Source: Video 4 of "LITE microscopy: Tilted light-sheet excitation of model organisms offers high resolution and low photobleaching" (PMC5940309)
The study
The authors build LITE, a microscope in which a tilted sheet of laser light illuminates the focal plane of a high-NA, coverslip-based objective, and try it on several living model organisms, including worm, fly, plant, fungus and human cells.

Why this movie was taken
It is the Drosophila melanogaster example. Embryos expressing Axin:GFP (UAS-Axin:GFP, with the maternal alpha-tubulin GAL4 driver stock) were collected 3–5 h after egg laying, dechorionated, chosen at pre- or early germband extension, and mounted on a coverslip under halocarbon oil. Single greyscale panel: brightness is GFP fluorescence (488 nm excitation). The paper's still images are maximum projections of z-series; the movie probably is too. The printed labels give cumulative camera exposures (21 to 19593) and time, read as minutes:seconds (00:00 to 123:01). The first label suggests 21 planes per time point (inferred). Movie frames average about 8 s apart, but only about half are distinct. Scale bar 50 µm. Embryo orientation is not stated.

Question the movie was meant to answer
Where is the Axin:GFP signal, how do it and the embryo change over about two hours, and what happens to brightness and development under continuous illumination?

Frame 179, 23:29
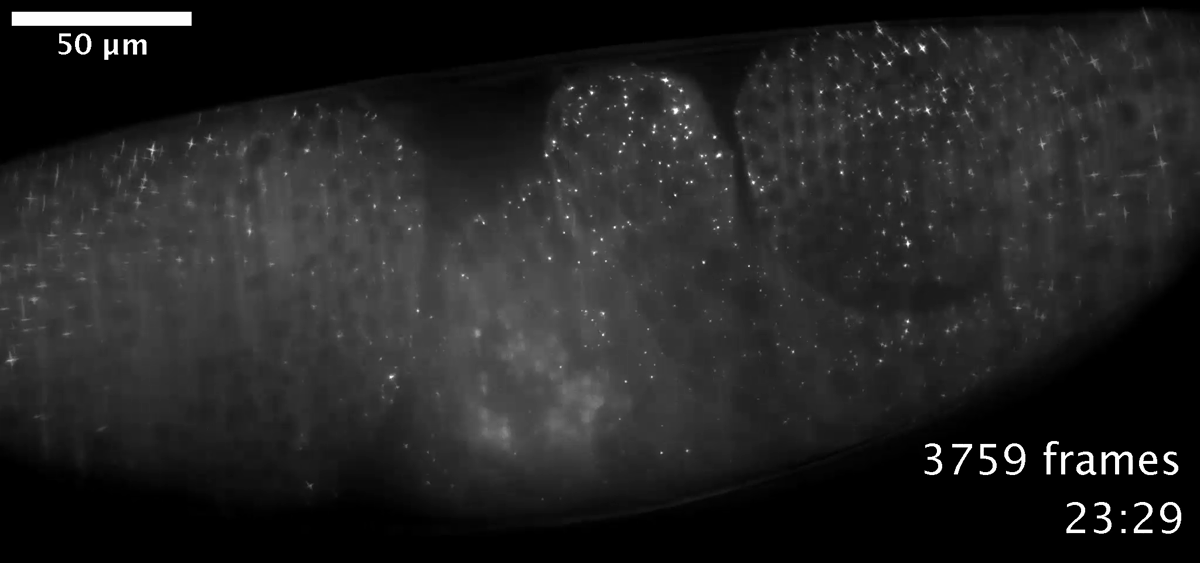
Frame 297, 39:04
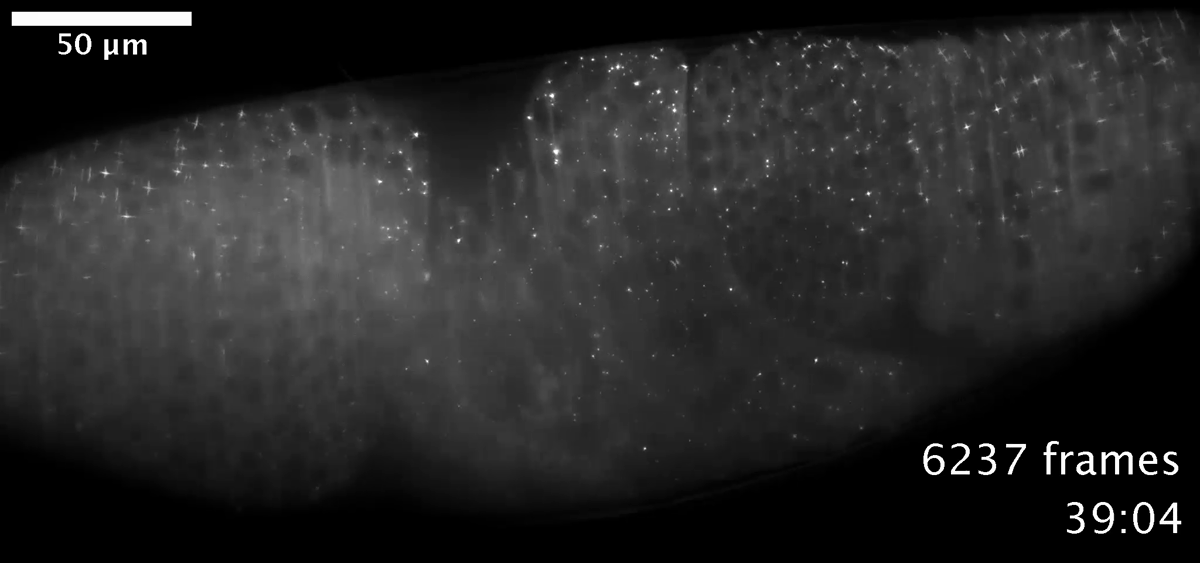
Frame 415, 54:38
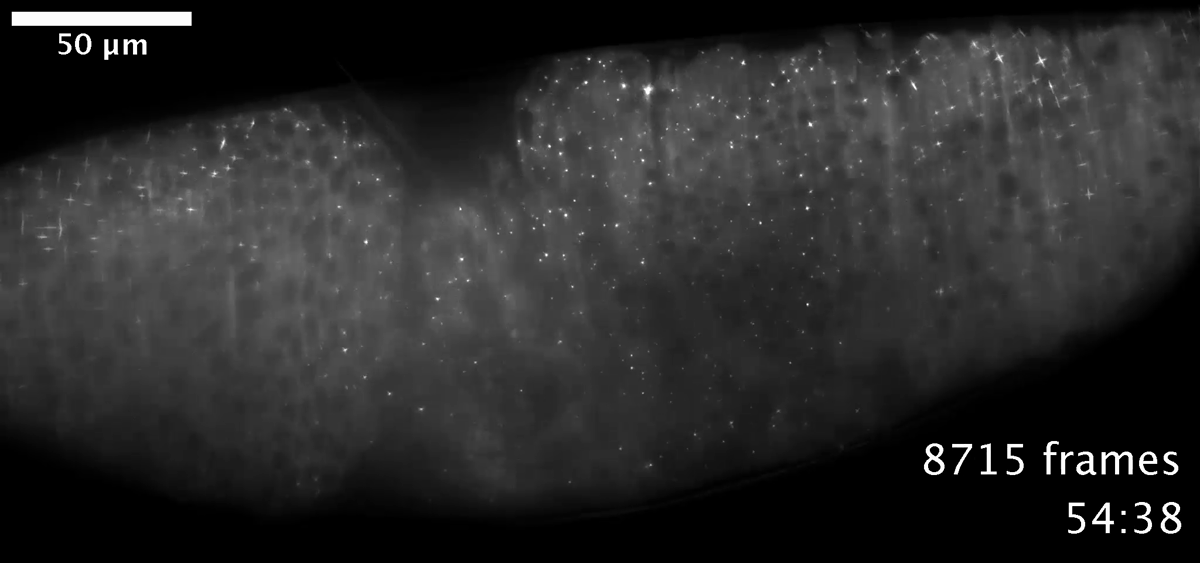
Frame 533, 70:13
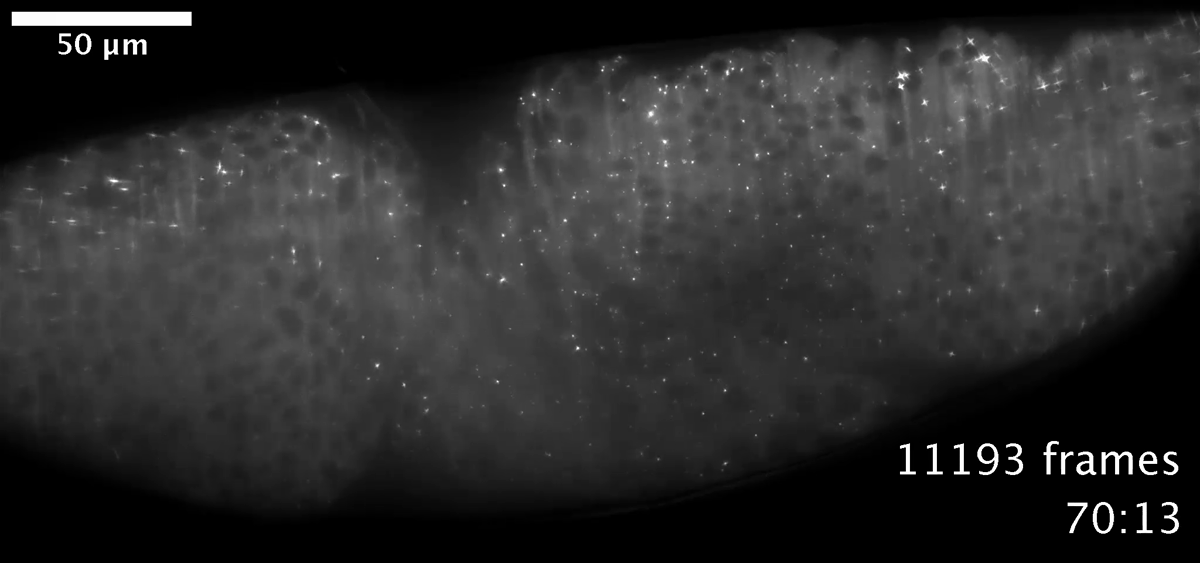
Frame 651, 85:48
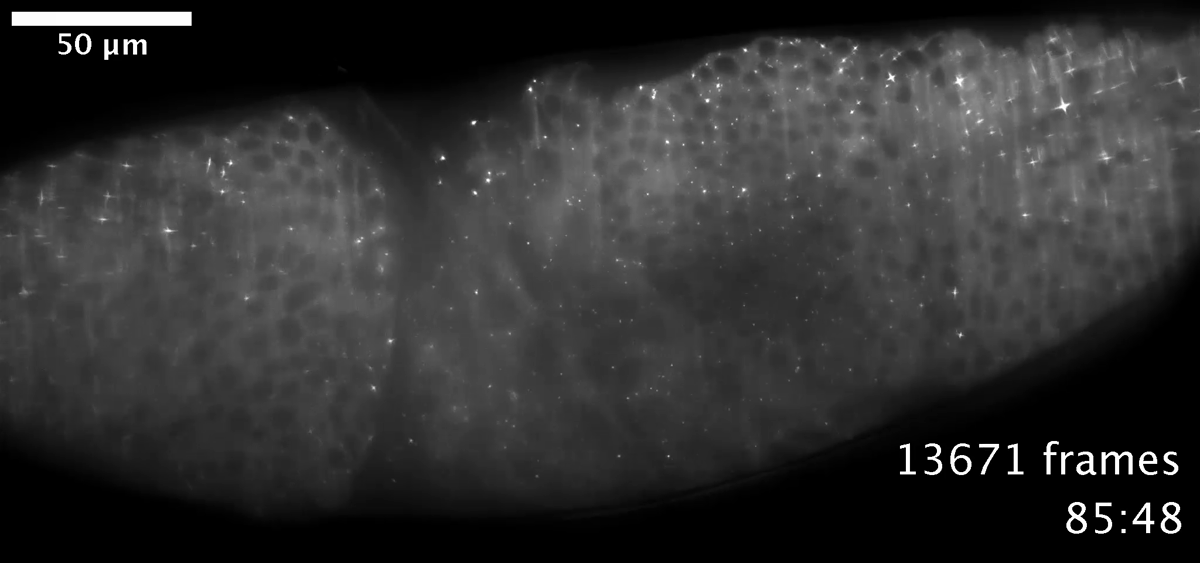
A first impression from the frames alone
Head margin swings back and forth about every five minutes, out of step with the notch floor. In my notes the head edge moved 5-7 µm to and fro roughly every five minutes. The notch floor brightened and lifted near 44, 48 and 54-55 min, usually as the head edge withdrew. The swings begin once the germband has closed the gap and presses on the fold, and they fade after it stalls. A confined, pressurised yolk may slosh between compartments, or the head or yolk-cell cortex may contract rhythmically. Pulsing of single cells is known in fly epithelia, but usually on shorter periods and smaller scales than this. The opposed phase is seen; the mechanism is a guess.

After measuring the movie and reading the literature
Fly embryo head sheet rocks back and forth
In one fly embryo, the upper head sheet slid several micrometres back and forth every four to six minutes for about six strokes as the trunk finished extending, and beside it the floor of the notch brightened on five of six withdrawals of the head's near edge.

What would settle this could not be run: no second embryo, myosin or yolk marker, or z-planes. The following describes one embryo.

As the fly germband finishes extending, its tip comes up behind a lobe of trunk separated from the head by a dark dorsal notch. Kymographs show many head puncta and nuclei tracing the same zigzag. The first reader called this a swinging margin; it is the upper head sheet, moving most in its middle. The largest stroke, between 49 and 52 minutes, was about 14 µm mid-head and 4-9 µm near the edge.

Six withdrawals and six advances came at 4-6 minute intervals between 34 and 62 minutes. Reversals exceed correlated random motion in four of five head windows, but a repeating 5-minute peak does so in only one, so this is quasi-periodic, not a clock; no window passes at 5-30 minutes. The trunk moved 0.1-0.2 µm rms in this band against about 1.2 µm in the head, ruling out stage drift and whole-embryo rolling.

The notch floor brightened within a minute of five of six withdrawals of the near edge and at most one of six advances (chance about 2.4 of six, p 0.03-0.04). For the head as a whole the count is not significant (at best four of six, p 0.10-0.18), and with a stricter threshold the lower floor also fails. Near-edge correlations are -0.66 to -0.80. No significant relation with the head average is seen before 32 or after 62 minutes. The largest brightenings are 11-13 minutes apart and two precede the swings. So the opposed phase is real near the edge and for this half hour, but the floor is not a mirror of the head. Nor do the swings stop when the germband stalls near 55 minutes; they shrink to about a third to a half.

Mechanism is inference. The front of the head stretches as the sheet moves back, while the area of the moving core does not follow the motion. That favours a sheet pushed or pulled from neighbouring tissue or yolk surface over one contracting by itself. Diffuse bright material entering and leaving the notch fits yolk, unproven. Passive buckling under germband pressure is the main rival. The projection is 11.5 µm deep, so local tilt may contribute.

The paper mentions only Axin localisation, normal extension and little bleaching. Nearest in print are possible yolk-sac oscillations coupled to serosa in Megaselia and amnioserosa cell pulsing at 90-360 s in dorsal closure. Neither describes a rocking head sheet. This is a lead, not a finding.

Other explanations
1. Passive response of a confined head to germband pressure, with buckling or stick-slip on the vitelline membrane (0.27). For: strongest at 45-55 min, during fast germband advance; the head core moves without a matching area change. Against: persists at about a third to a half of the peak for an hour after the stall; the germband tip has no matching oscillation (rms 0.15 µm, r -0.23).
2. Contraction of the visible head ectoderm itself, as the reader suggested (0.08). Against: head-core area does not follow the motion (r -0.09); flow-based strain is only approximate, so not excluded.
3. Local divisions of head mitotic domains (0.08, may contribute). For: these domains deform head tissue (PMC12527948). Against: repeated return strokes of a coherent sheet are not expected from one division round. Mitoses not counted.
4. Rolling or tilt of the head in an 11.5 µm-deep projection (0.09). Floor brightness could be yolk moving in z. Against: whole-embryo rolling would move the trunk. Local tilt is not testable here.
5. Stage drift, refocus or codec artefact (0.03). Rejected by the still trunk and smooth tracks.
Phototoxicity or mounting stress as the trigger cannot be excluded under any of these.

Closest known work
Nearest: PMC6231767 (opened), Megaselia abdita: optical flow detected 'potential oscillations' of the yolk-sac membrane along the head-tail axis, coupled to overlying serosa cells. Same: fly embryo, yolk-surface oscillation coupled to tissue. Differs: species, serosa cells, 10-min recordings; no head sheet motion. Left as new: a coherent 4-6 min rocking of Drosophila head ectoderm at late germband extension, and its near-edge opposition to notch brightness.
PMC4656187 (opened): amnioserosa cells pulse at 90-360 s (285 s dominant in early dorsal closure). Same: timescale. Differs: single cells, later stage, other tissue.
PMC12527948 (opened) and PMC12527943 (opened): compression or collision at the head-trunk boundary. Same: place. Differs: the passages searched show no rocking.
PMC9574642 (opened): amnioserosa review; passages searched show no head oscillation.
PMC3174941 (title and abstract only): amnioserosa pulsation in dorsal closure.

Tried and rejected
Whole-region phase correlation did not finish, replaced by optical flow and windowed correlation. Peak picking without a proper band-pass gave misleading 7-11 min intervals after 60 min. Stage drift and keyframe artefact rejected. The abrupt floor dimming at 45 min was checked for refocus: local to the notch, no matching jump in head or germband brightness. Edge-threshold tracking too noisy to carry the claim. Fading after the stall holds only as reduced amplitude. Event counting added on review: the whole-head count fails (p 0.10-0.18), the near-edge count holds except at the strict threshold for the lower floor. Head-core area change does not follow the motion. Ten literature searches found no report of head-sheet rocking; they cover open PubMed Central titles and abstracts only.

